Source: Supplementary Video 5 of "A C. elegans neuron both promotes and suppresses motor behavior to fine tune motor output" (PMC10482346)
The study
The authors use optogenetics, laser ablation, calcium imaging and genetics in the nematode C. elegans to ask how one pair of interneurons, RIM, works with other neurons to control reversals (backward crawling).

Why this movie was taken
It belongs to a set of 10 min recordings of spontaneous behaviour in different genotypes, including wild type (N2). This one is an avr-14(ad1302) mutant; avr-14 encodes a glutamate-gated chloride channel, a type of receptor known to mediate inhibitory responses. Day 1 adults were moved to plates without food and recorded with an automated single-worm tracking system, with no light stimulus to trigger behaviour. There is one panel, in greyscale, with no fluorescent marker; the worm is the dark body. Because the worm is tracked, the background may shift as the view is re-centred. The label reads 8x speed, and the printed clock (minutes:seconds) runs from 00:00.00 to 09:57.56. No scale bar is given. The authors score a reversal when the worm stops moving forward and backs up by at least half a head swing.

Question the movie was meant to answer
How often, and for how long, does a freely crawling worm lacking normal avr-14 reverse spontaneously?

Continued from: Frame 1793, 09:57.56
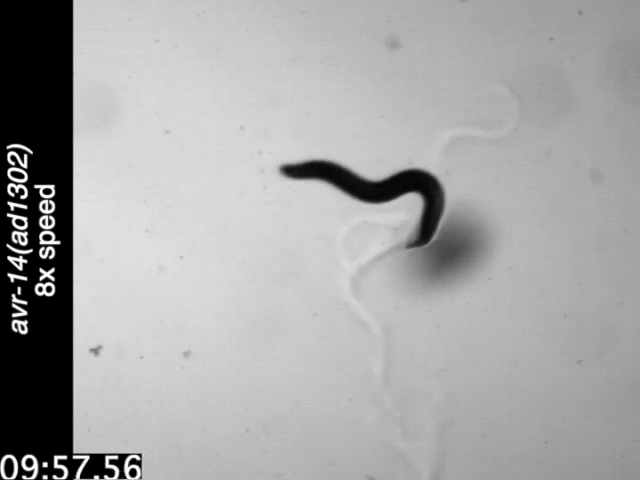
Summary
The worm crawls by passing alternating dorsal and ventral bends along its body. In other work, AVB and B-type motor neurons drive forward waves, while AVA and A-type motor neurons, with RIM, drive backing. No neurons are imaged here, so these assignments are inferred.

The mutant crawled mostly forward until about 60 s, apart from a short reversal at 10–13 s, laying an egg at 30–38 s. It then searched locally until about 340 s, reversing every few seconds at the peak (60–146 s). Omega turns were completed at 94–98, 147–151 and 241–253 s, and a last looped turn released it at 325 s. Mostly forward dispersal followed to 441 s, including a fast run after the turn at 403 s, so propulsion is intact. A reversal at 459–463 s ended in an omega turn, and an essentially forward run lasted to 523 s. Five reversals came between 523 and 563 s, and the last, at 589–592 s, ended in another omega turn (09:57). Without normal AVR-14, both motor states and the turns linking them remained usable.

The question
Answered for this worm. Taking about 0.15 body length as half a head swing, it made roughly 35–40 reversals in 10 min, about 4 per minute: 1 in the first minute, 9 and 7 in the next two, then 2–4 per minute. They were short: median about 2 s and 0.3–0.4 body length, with the longest about 7 s (ending at the 04:01 frame) and the largest about 0.9 body length (459–463 s). A dozen more backward slips of 0.10–0.15 body length are borderline. Images come once per second and backing is hard to measure inside closed loops, so counts and durations are approximate.

In the N2 recording of the same set, scored the same way, about 20 reversals occurred, median about 4 s and 0.8 body length. Both worms made a similar number over 0.5 body length (12 here, about 14 in N2), so the mutant's excess lies in short bouts. That is what weaker inhibition of the reversal circuit might give, and in other work losing RIM glutamate release also makes reversals more frequent and shorter (PMC8570696). But this is one worm per genotype, with time off food unmatched, so many worms are needed to attribute it to AVR-14.

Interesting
The mutant often began an omega turn and then undid it: at 86–89, 136–138, 312–316 and about 320 s the head touched or crossed the body, then was withdrawn by further backing. Backing drive may persist after turning starts. I am fairly sure of the first three events. N2 does this at least once too, so it is not specific to the mutant. Test: compare the fraction of loops undone in N2, avr-14 and rescued worms.

Reversals of at least 0.5 body length led into a closed loop more often (5 of 12) than shorter ones (about 4 of 27), and the large turns all bent to the same side, the side where the egg emerged, so ventrally. In other work long reversals also favour ventral omega turns (PMC3614513). That coupling seems preserved here; confidence is moderate with so few events. Test: relate reversal length to turn angle while imaging RIV and SMD.

Backing steps were typically 0.15–0.3 body lengths per second, against about 0.1 in ordinary forward crawling, yet forward bursts of about 0.25–0.35 followed turns near 98, 151, 325 and 405 s. The speed limit is thus not set by direction alone; a turn may briefly raise forward drive. I am confident of the speeds, not of the cause. Test: track midbody speed in both genotypes while imaging AVB and AVA calcium.

